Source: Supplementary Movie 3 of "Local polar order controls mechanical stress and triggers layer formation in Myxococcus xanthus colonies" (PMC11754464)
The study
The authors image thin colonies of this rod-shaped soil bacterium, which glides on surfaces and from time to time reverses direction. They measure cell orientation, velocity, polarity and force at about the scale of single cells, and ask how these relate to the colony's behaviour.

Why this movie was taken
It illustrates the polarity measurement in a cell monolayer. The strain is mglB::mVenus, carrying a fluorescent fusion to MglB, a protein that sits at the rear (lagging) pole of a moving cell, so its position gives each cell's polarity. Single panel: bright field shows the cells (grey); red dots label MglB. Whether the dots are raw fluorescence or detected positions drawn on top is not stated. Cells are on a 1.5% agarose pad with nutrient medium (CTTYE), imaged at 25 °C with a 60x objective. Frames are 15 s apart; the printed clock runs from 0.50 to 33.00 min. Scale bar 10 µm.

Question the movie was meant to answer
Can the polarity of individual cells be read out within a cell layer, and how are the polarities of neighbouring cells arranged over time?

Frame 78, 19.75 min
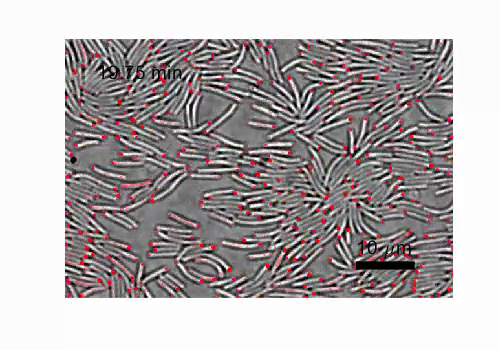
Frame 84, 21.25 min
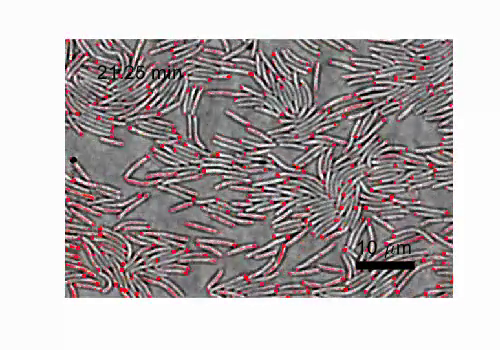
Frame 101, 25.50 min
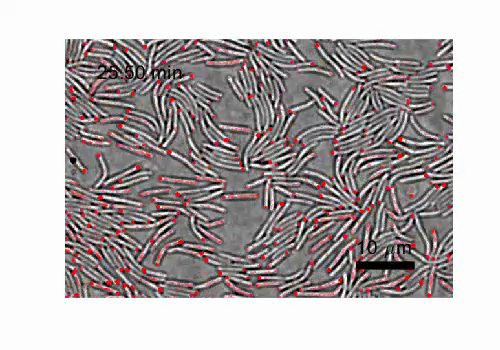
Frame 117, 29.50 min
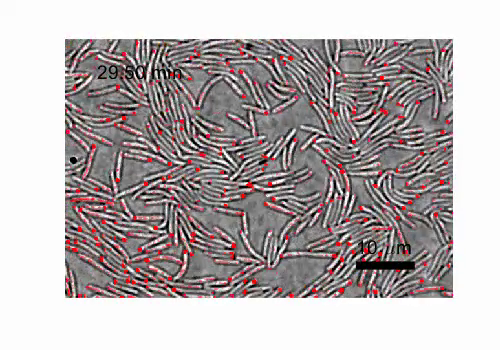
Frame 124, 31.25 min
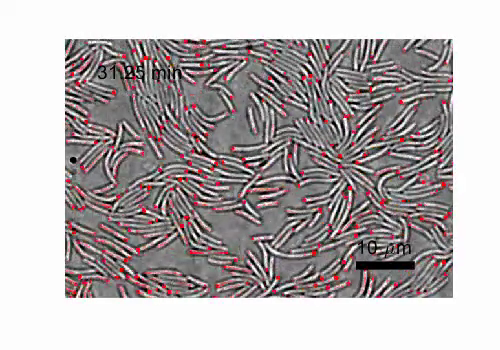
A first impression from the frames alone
Radial asters keep re-forming near one mismatched site although MglB does not show uniform inward drive. Seen: rods converge on a core here at about 19-20 min. They twist into a swirl by 21.25 min, regain radial order by about 22.25 min and keep it to 25.5 min. The largest aster forms at 30-32 min, within several µm to about 10 µm of the earlier site. MglB sits on outer ends of some arms and near inner ends of others. Established: reversing rods with head-tail mixing should order nematically, where half-integer bends are favoured and a full radial defect tends to split. Inference: splay trapped between two blocks with mismatched axes, or a local feature such as slime, may repeatedly seed asters without shared polarity. The aster-swirl-aster sequence suggests the core buckles under compression and then recovers.

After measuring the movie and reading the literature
Star-shaped cell clusters form in many places
In a thinning layer of gliding bacteria, rods briefly fan into comet- or star-like clusters with mixed head-tail directions; 25 such episodes were counted across one movie, and they were not grouped at the flagged site more than chance allows.

Myxococcus rods in a thin layer usually lie parallel, and where the pattern fails it makes half-integer defects. The first reader saw radial asters return to one site, twist and recover, without MglB pointing uniformly inward. What causes such clusters cannot be tested here: there is one thinning field, no force data and no matched-density control.

The clusters are plain to the eye. A radial-order score finds them near the site at 18.25-20.0, 26.75-28.0 and 29.75-31.75 min, 3 of 25 episodes in the movie, the last about 6 µm from the first. The first does twist, from near 0 to as much as 48 degrees, and radial order returns at 22 min with a shifted core. It does not hold to 25.5 min.

Two parts of the claim weaken. The first is topology. A detector that reads synthetic asters and comets correctly gives +1/2 at 16 px in 17 of 22 readable episodes and +1 in 2. A radial +1 is found on a 3.4 µm loop when centres are searched, for 1-1.5 min at a time. Most clusters are best read as splayed comets, some as two comets side by side. The second is place. Episodes separated in time are no closer than random positions would give (p about 0.25 at three distances), and the strongest aster lies elsewhere. This does not support slime or trapped splay, though one field cannot exclude a weak effect.

The polarity part largely holds. Dots assigned to cell bodies agree with their motion in 75-83% of confident cases. During the 25 radial episodes 54.6% of radially oriented cells point inward, and 48.4% beforehand. The two main clusters differ: before the first, 22 of 52 point inward; before the largest, 40 of 61, falling to 31 of 62 once formed. That second count speaks for inward drive as a contributor to one aster. It is not consistent, and roughly 20% of assignments are wrong.

The layer also changes. Gaps open and half-integer loops of both signs rise about nine-fold, with some director noise in gaps possible. Three confluent movies show almost no radial order. That gaps permit splay is inference. A preference for splay is unproven: radial +1 loops outnumber tangential ones late on, but episodes number 25 and 20, and spiral angles show no preference.

The source paper already plots mixed, fluctuating polarity around +1/2 defects (Figs. 1f and 2). Keyword searches of text and supplement found no asters; Figs. 3, 4 and S18-S19 were not viewed. Literature searches gave no direct match. This is an ordinary defect pattern, with low interest.

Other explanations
1. Site memory (slime, agar feature, or splay trapped between two blocks). For: 3 of 25 episodes within about 7 µm of each other, and a high mean score. Against: no excess over random positions (p about 0.25), the later cluster offset by about 6 µm, stronger asters elsewhere. About 10%; one field cannot exclude a weak effect.

2. Inward polar drive builds asters. For: before the largest cluster 40 of 61 cells and 25 of 34 moving dots point inward; all seven windows of the first cluster have positive mean inward polarity, 0.08-0.35, each within about 2 SD of random places (SD 0.17); 60-61% inward 1-2 min after strong peaks. Against: 22 of 52 inward before the first cluster, 48.4% before all 25 episodes, 31 of 62 during the largest, and dots move outward on balance during episodes (42% inward, CI 37-47). About 20% as a contribution; not needed for every aster.

3. Core buckles under compression and recovers. For: the twist sequence is real. Untested: no forces in this movie. The dot survival measure (1 of 14 after about 2 min) cannot decide, because linking loss of about 25% per frame would give nearly the same. Cells at about 2.8 µm/min could leave the disc in that time, so the returning radial order may be other cells. About 10%.

4. Artefact of drift, scale bar or overlay. Against: little drift, scale bar masked, red dots replaced before measuring, rods visible by eye. Under 3%.

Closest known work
PMC11754464 (the only paper opened; same strain and movie). Same: +1/2 defects with mixed, fluctuating polarity and inward or outward flux. Left as new: transient full radial clusters in a thinning layer and their scatter over the field, from one movie.

Copenhagen et al. 2021, Nature Physics, cited in the supplement (not opened, not returned by the search): +1/2 defects promote layers in M. xanthus.

PMC4550276 (abstract opening only): mechanical alignment and clustering of model M. xanthus; no asters in the part read.

PMC4881031 (abstract opening only): stigmergy in M. xanthus migration between medium and coverslip, nearest to surface memory; no recurring asters in the part read.

PMC8963879 (abstract opening only): radial order in inward-growing colonies; growth-driven and larger in scale.

PMC12423650 (abstract opening only): model of mixed polar and nematic symmetry; theory.

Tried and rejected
An early run used a crop that included the white border and misplaced the scale bar; its border peaks were discarded and everything rerun on the right panel. Lagged analysis put inward polarity at 61% 1-2 min after strong peaks, but frames of one episode are not independent; with episodes as units the later value is 53.7%, CI 49-58. The outward bias of dots during asters was not built on, since linking near crowded cores is poor. The dot survival measure was dropped because linking loss explains most of it. The spiral-angle trace after frame 90 often sits on the search-window edge and was not used. Dot counts show no clear accumulation at the site. Not run: gap fraction around asters against random places.

